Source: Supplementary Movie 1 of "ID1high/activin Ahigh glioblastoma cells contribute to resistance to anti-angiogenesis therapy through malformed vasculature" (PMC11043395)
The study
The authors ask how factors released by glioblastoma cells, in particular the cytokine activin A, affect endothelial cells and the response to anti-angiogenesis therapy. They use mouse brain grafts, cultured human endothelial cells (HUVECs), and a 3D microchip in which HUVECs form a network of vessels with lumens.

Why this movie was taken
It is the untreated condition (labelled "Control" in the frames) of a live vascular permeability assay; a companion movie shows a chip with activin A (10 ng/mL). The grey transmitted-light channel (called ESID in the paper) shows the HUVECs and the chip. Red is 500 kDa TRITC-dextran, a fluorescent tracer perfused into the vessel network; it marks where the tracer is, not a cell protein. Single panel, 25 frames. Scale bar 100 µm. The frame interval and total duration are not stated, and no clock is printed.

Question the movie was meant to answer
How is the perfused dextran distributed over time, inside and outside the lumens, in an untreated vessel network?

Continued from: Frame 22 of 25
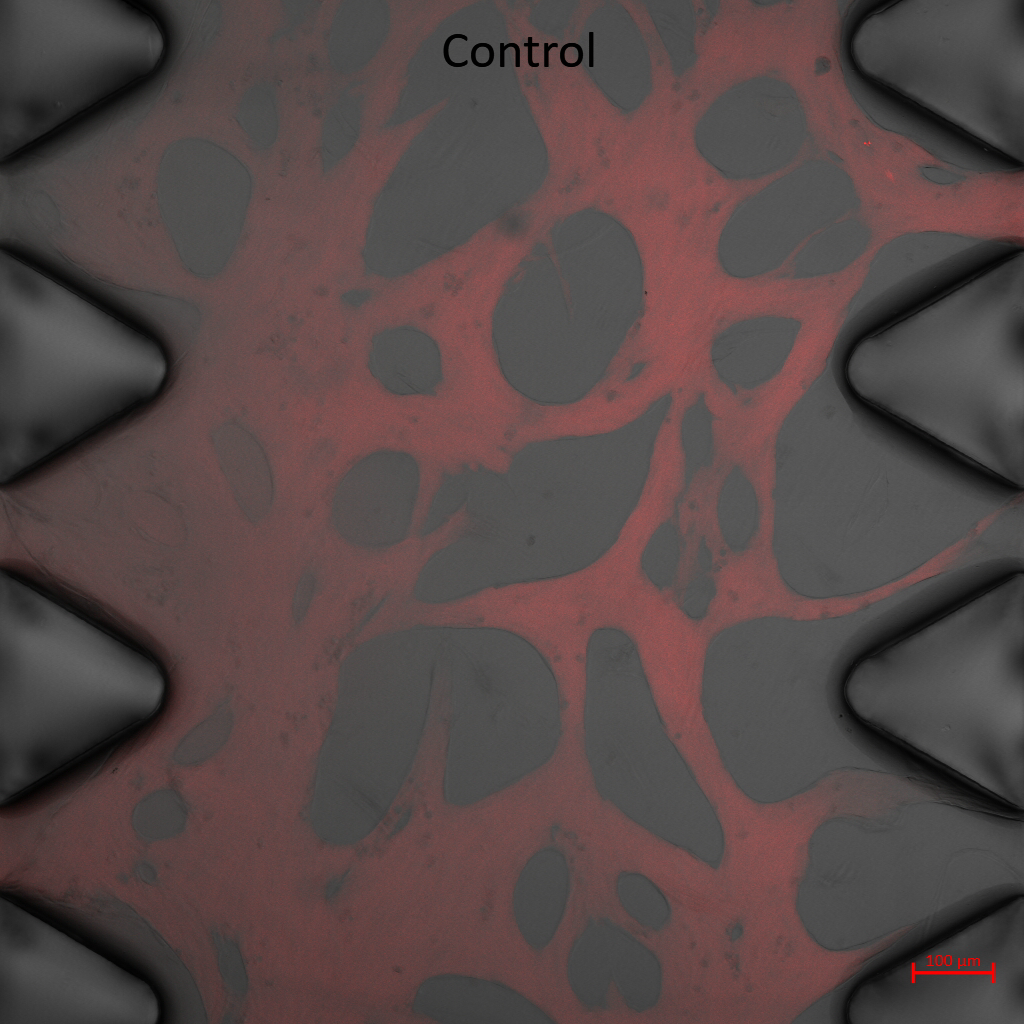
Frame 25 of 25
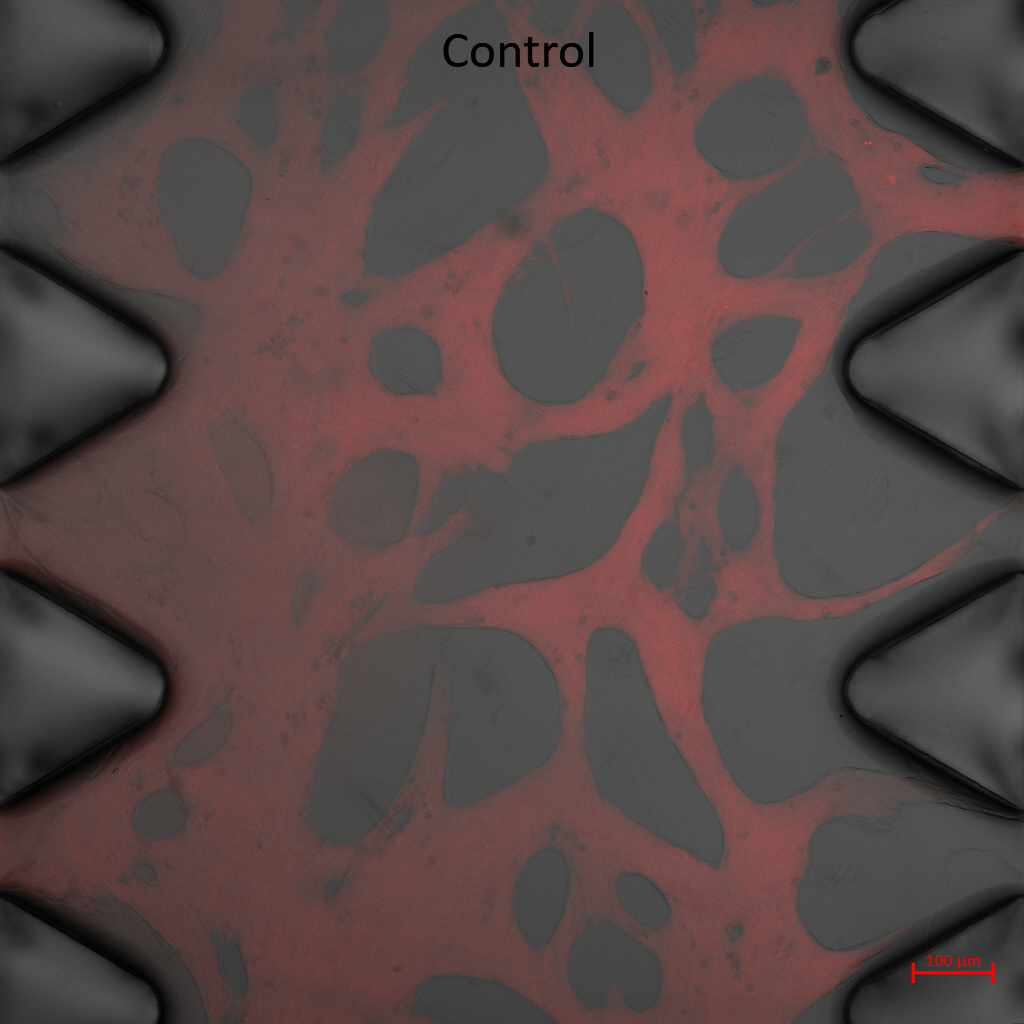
By the end of the recording this untreated endothelium holds the dextran well near the inlets but not on the far side. The elongated island reaches about two-thirds of the signal in the neighbouring lumen, and the small islands toward the lower far opening are plainly labelled. The round island reaches about a third in its far-facing half and a fifth in the other. Tracer also extends farther into the large island below it and has begun to enter the far tip of the angular island beside it. The leading edge is therefore still moving inward through the matrix. It has no plume or single breach, and its starting point, far gel edge or leaky far-side vessels, stays unresolved.

The lumens also brighten again slightly, including those near the inlets, so the network has not fully levelled off. Islands near the inlets stay at background with sharp borders, and the large rounded island in the upper far region is only barely raised.

The older debris stays lodged and the HUVEC borders do not retract, so no gross change in cell shape accompanies the tracer's spread. Overall, this baseline shows strong local retention together with slow extravascular accumulation from one side. Without timing or calibrated intensities it gives no permeability value, nor says how activin A changes it.

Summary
The HUVECs form a branching network of connected lumens around islands of matrix, and the wall is meant to keep 500 kDa dextran inside. Times are frame numbers only. At frame 1 the lumens already hold faint tracer, mostly on the inlet side and along the lower edge. By frame 7 they have brightened strongly and tracer has reached most branches, while the islands stay at background with sharp borders. From 7 to 10 dextran passes out through the lower opening between the far posts, and by 13 it is filling the middle opening there, strongest at its channel mouth. From 14 on it enters enclosed islands: first the elongated one near the far posts, then smaller ones toward the lower far opening, the round island (about 18–19) and the edge of a large island (about 20–22). By 25 the elongated island reaches about two-thirds of the neighbouring lumen's signal. Inlet-side islands stay dark throughout, and the HUVEC layer does not visibly retract. Debris drifting against the tracer's advance (frames 7–10) suggests slow, uneven flow.

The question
The movie answers this partly. In the lumens, dextran rises quickly from frame 1 to 10, then slowly, reaching the far-side regions last and still creeping up at 25. Outside, two behaviours coexist. Islands near the inlets stay at background beside the brightest lumens, which shows strong local retention. Islands on the far side fill one after another from the far posts inward, so tracer does accumulate extravascularly even without activin A. An out-of-focus lumen is unlikely, because the adjacent lumens filled long before these islands rose. Leaky far-side vessels, or entry from the far channel through incompletely lined gel, could both supply it. Without timing, calibrated intensity or depth, the movie gives no permeability value, and it alone cannot show an activin A effect.

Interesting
First, extravascular tracer spreads as a front from the far side rather than from the brightest lumens. The middle opening fills from its mouth (frames 10–13), and the round and large islands are brighter on their far-facing sides (19–25). In the companion activin A chip, islands near one post row also fill earliest and most, so the gel edge may matter in both. Confidence is high for the order, low for the route. Sealing or staining the gel edge for VE-cadherin, and adding a second tracer to the far channel only, would separate edge entry from wall leakage.

Second, fine lines inside islands take up tracer without a halo (an inlet-side one by frame 7, one in the oval island by about 11–13). They may be narrow lumens or perfused sprouts; moderate confidence. High-resolution stacks with an endothelial membrane marker would show whether they are hollow.

Third, debris and an aggregate move against the tracer's advance, then lodge or jump (frames 7–16). Uneven pressure could create recirculating or stagnant branches with different shear; low to moderate confidence. Tracking inert beads at known pressures, then comparing local junctions, would test this.

